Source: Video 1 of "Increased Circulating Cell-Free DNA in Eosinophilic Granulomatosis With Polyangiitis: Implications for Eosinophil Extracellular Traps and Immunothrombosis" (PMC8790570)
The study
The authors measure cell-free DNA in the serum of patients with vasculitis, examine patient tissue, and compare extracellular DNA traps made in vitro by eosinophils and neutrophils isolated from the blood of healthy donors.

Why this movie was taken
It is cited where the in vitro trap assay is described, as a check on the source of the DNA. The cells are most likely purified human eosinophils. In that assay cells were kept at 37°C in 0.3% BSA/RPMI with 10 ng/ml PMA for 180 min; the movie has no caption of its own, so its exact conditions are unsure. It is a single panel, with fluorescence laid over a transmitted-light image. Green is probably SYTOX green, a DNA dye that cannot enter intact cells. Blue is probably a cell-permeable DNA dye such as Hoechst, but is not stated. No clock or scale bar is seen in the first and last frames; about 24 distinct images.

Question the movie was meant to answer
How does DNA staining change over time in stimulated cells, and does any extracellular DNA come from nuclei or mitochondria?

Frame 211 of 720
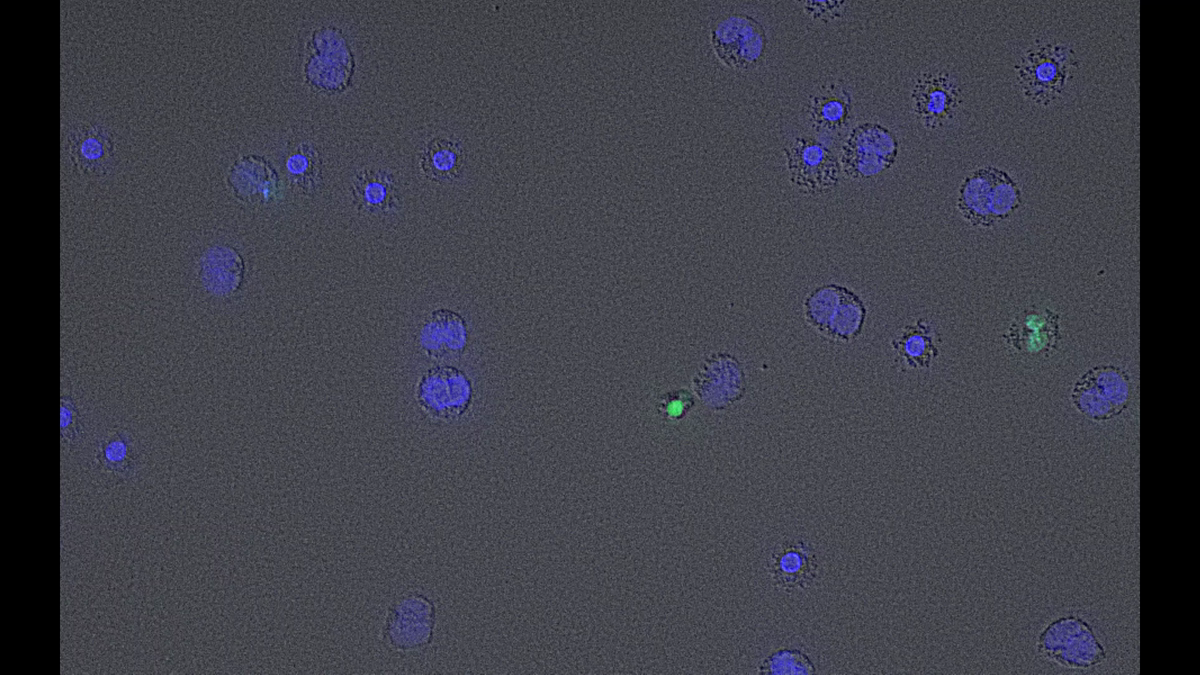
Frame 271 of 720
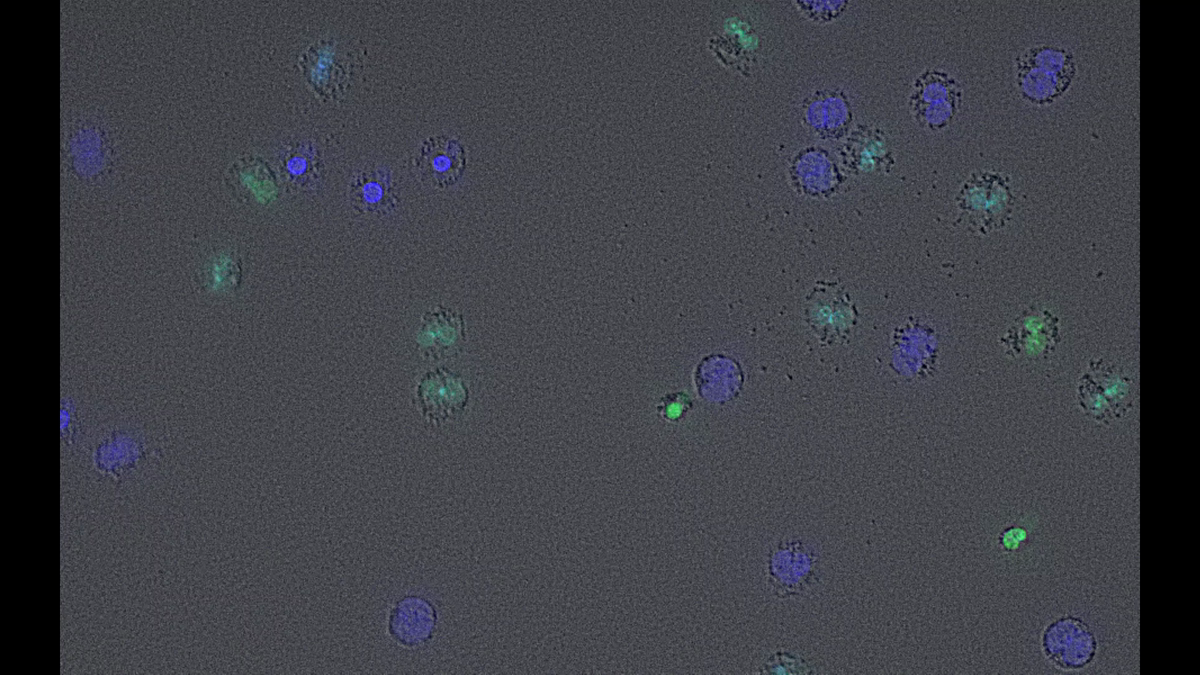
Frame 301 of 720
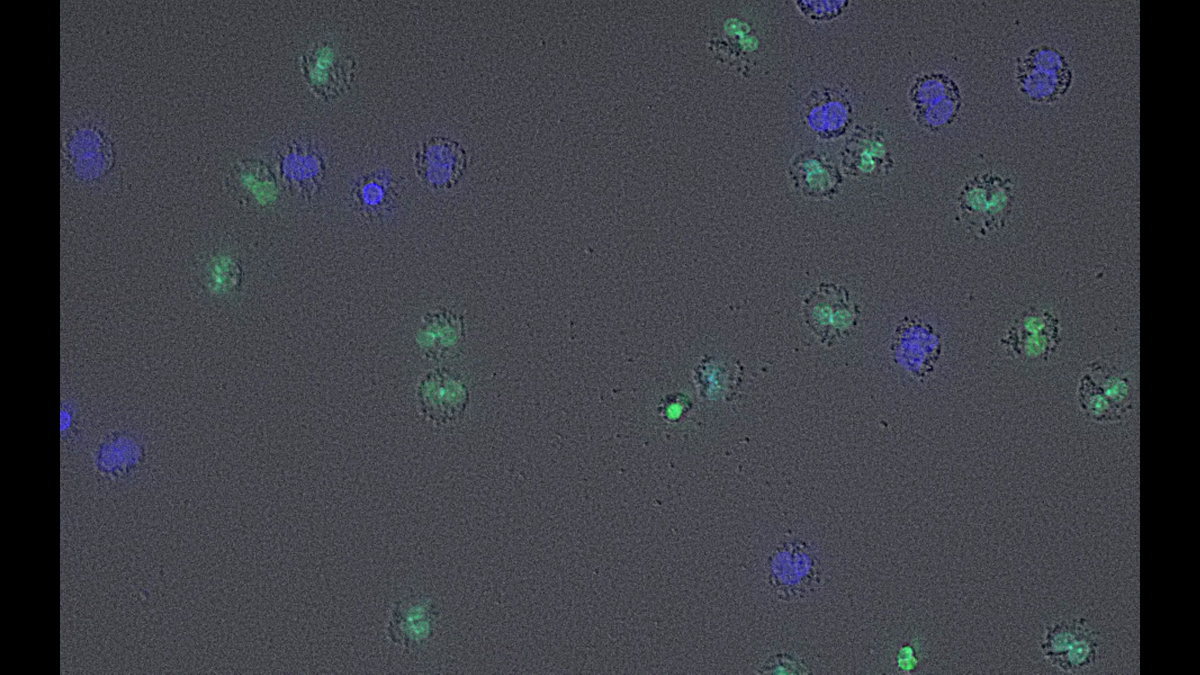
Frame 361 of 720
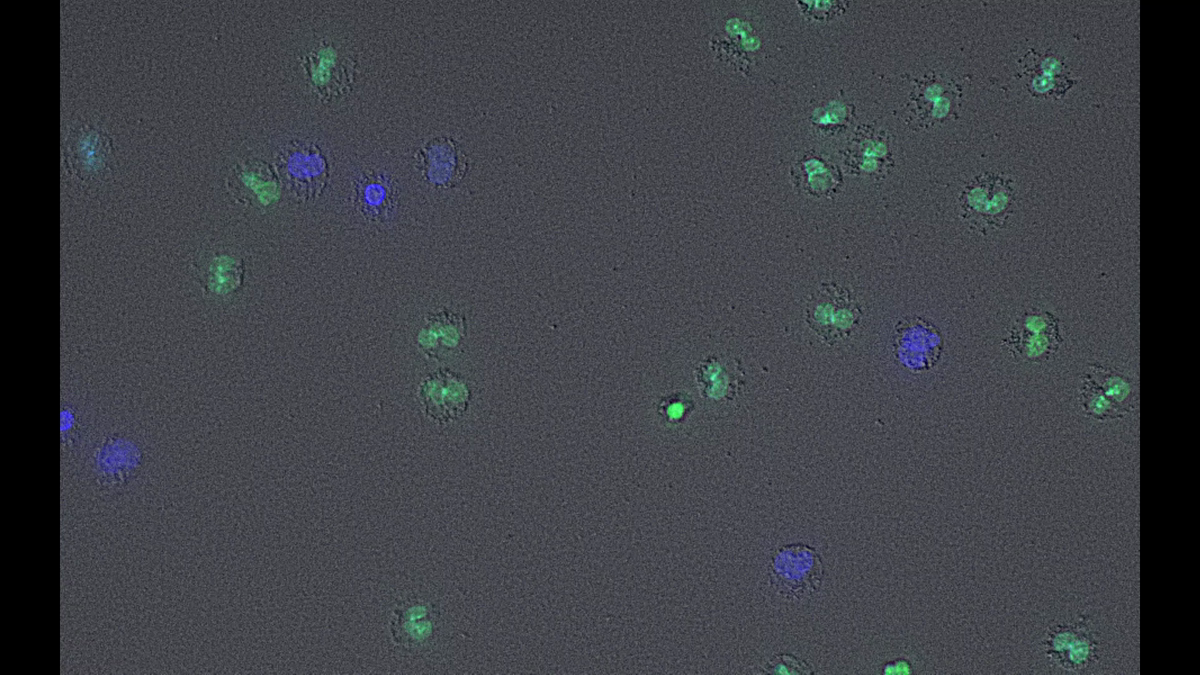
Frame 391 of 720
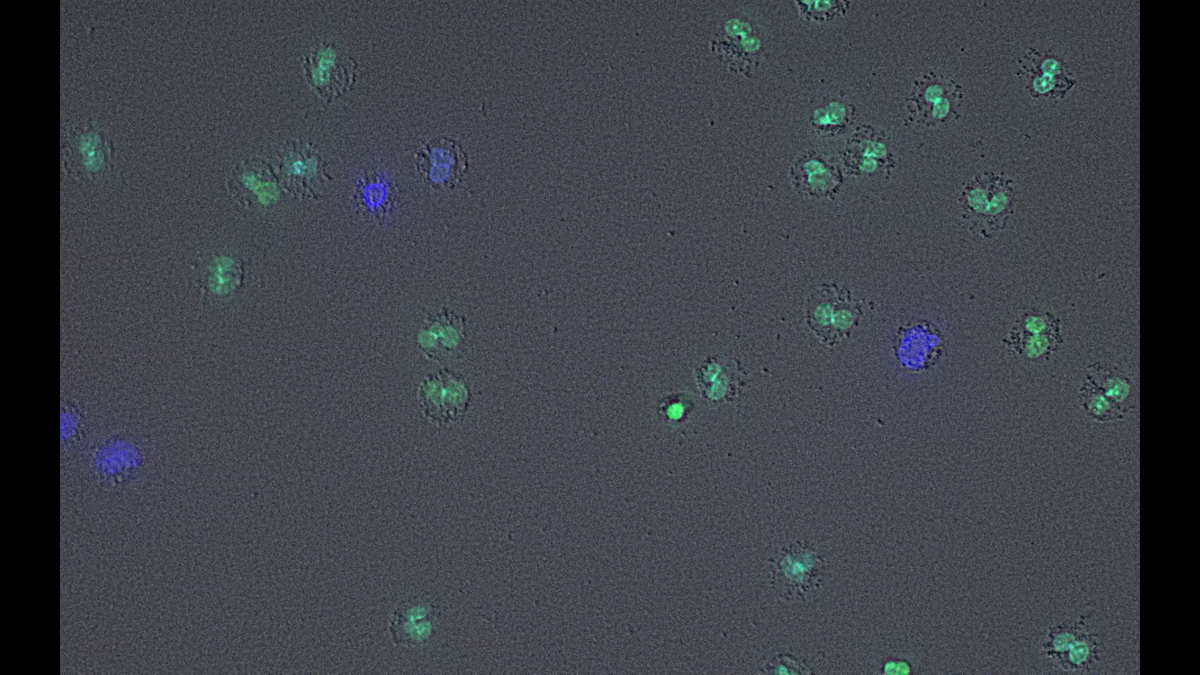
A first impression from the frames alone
Swollen chromatin contracts at rupture and then holds a fixed two-lobed form instead of spreading as a trap. Seen: nuclei that had expanded several-fold shrink to a little under half their swollen area within one image step as the granule ring loosens and SYTOX enters. They then keep size and place for hundreds of frames with no spreading web. Established: in neutrophils chromatin swelling is thought to drive rupture and DNA release [PMC6138659]. Inference: pressure loss, ions entering at lysis, cationic granule proteins or residual lamina could condense and retain the DNA. Lysis with SYTOX uptake would then overcount traps if scored by SYTOX area or positivity alone.

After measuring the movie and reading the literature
Swollen eosinophil nuclei shrink when the cell bursts
In one movie of stimulated eosinophils, all 26 nuclei that could be followed through cell leakage shrank to about half their swollen area and then stayed as small, mostly two-lobed bodies with no visible spreading net.

The tests that would give a cause (lamin or histone labels, changed salt, osmotic lysis) cannot be run on this movie, and there is no second movie. What follows is a measured event with an untested mechanism.

A PMA-stimulated neutrophil swells its chromatin until it bursts, and the DNA then spreads (PMC6138659). These eosinophils share the first half. Nuclei become small and round, then swell to about 2.5 times their starting area inside a ring of granules. When SYTOX enters, they shrink. In 26 of 26 cells the nuclear area one image later was below 0.75 of the swollen value, median 0.53, and the two dyes summed agree (26 of 26, median 0.54). Swollen intact cells changed by about 3% per image and remnants not at all. Remnants kept their shape, correlation 0.98.

Several measurements are weaker. Blue alone passes in 21 of 26. Threshold-free radius falls only to about 0.86, and one cell of 26 does not shrink by it at first SYTOX. Cell height is unknown, so volume loss is not shown. No web was visible, but a haze of about 4 grey levels limits detection, and I did not test strands of known brightness. Nine ruptures coincide with a burst of floating particles, suggesting a disturbance or time gap; the other 17 contract just as much.

Two of 26 cells hint at mechanism: one caught with a small, dye-filled lobe beside a large unfilled one, and one with scattered granules and a still-swollen nucleus. When I tested this across all 26, lobe-by-lobe filling appeared in only one, and dye filling did not predict contraction (Spearman -0.23, p=0.27). Medium-driven condensation is therefore a slight favourite (40%) over deflation of an osmotically swollen nucleus (35%).

The end state is already in the source paper, which says EETs do not spread spontaneously and plots a roughly ninefold smaller SYTOX area than for NETs. Its SEM also shows threads after PMA, so 'no trap' is not established. A review calls eosinophil traps condensed and stable. The scoring warning is anticipated too: others require SYTOX areas larger than cells or class permeabilised cells apart from NETs. What I did not find, in nine other papers read in part and ten searches, is the contraction at leakage. It is a modest addition, limited to 26 cells in one uncontrolled movie.

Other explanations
1. Deflation of an osmotically swollen nucleus when membranes leak (about 35%). For: usually completed within one image, shape kept. Against: cells 4 and 11 only (2 of 26). It is nearly as likely as the favoured explanation.
2. Cationic granule proteins binding DNA (about 12%). For: median granule texture over the nucleus rises at rupture (possibly just a refocused or flatter cell). Against: cell 8 contracts with its granule ring still largely in place (1 cell).
3. Dye effect only (about 8%). For: blue total falls sharply at SYTOX entry, and blue alone is weaker, 21 of 26. Against: summed blue and green gives 26 of 26, and cell 8 contracts while SYTOX is at 21% of final. Without a histone label this is not fully excluded.
4. Threshold, flattening, focus or video compression (about 5%). Threshold changes the size of the effect, not its direction; the null is flat. Cell height is unknown, so loss of volume is not shown.
Separate issue: light damage or a disturbance may have caused some lysis, especially the 9 of 26 that ruptured together. That concerns why cells burst, and whether all are ordinary trap-forming deaths.

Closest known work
Nearest: PMC8790570 itself (passages and Figure 5 opened): same compact, non-spreading end state. Left as new: only the timing and size of the contraction, 26 of 26 cells.
PMC6138659 (passages opened): PMA neutrophils swell their chromatin, burst, then release NETs. Same swelling; opposite fate.
PMC6193060 (passages opened): review calling eosinophil traps stable and condensed, with low protease content; no rupture imaging in those passages.
PMC11882434 (passages opened): stages of EETosis live, single cells not tracked; counts EETs only as SYTOX areas larger than cells, so the scoring concern is already handled there.
PMC9301467 and PMC7930393 (passages opened): fixed-cell images of delobulation, expansion and release.
PMC12022494 (passages opened): non-ETotic cytolysis keeps round or oval lobes without chromatin spill; resembles the remnants, but fixed tissue.
PMC10285529 (passages opened): separates permeabilised neutrophils from NETs with Hoechst and SYTOX.
PMC9180302 (passages opened): separates eosinophil cytolysis from DNA projections.
PMC3694102 (abstract and introduction opened): ions and polyamines compact chromatin in permeabilised HeLa cells.
Not available: PMC9333458, PMC7132277.

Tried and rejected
Half-maximum areas: set aside because bridges between lobes bias them. A lobe-by-lobe wave as a general rule: tested in all 26 cells, seen in 1, dropped. Dye filling predicting contraction across cells: tested, not significant. Disturbance at frame 271 as the whole cause: rejected, 17 cells contract equally at other steps. Dye-only: unlikely after the two-channel sum. Halo as evidence of a web: not accepted, similar absolute level around the dead cell. Blue masks failed in cells 11 and 23, and the green mask at first SYTOX in cell 4, from weak signal or a neighbour entering the mask.

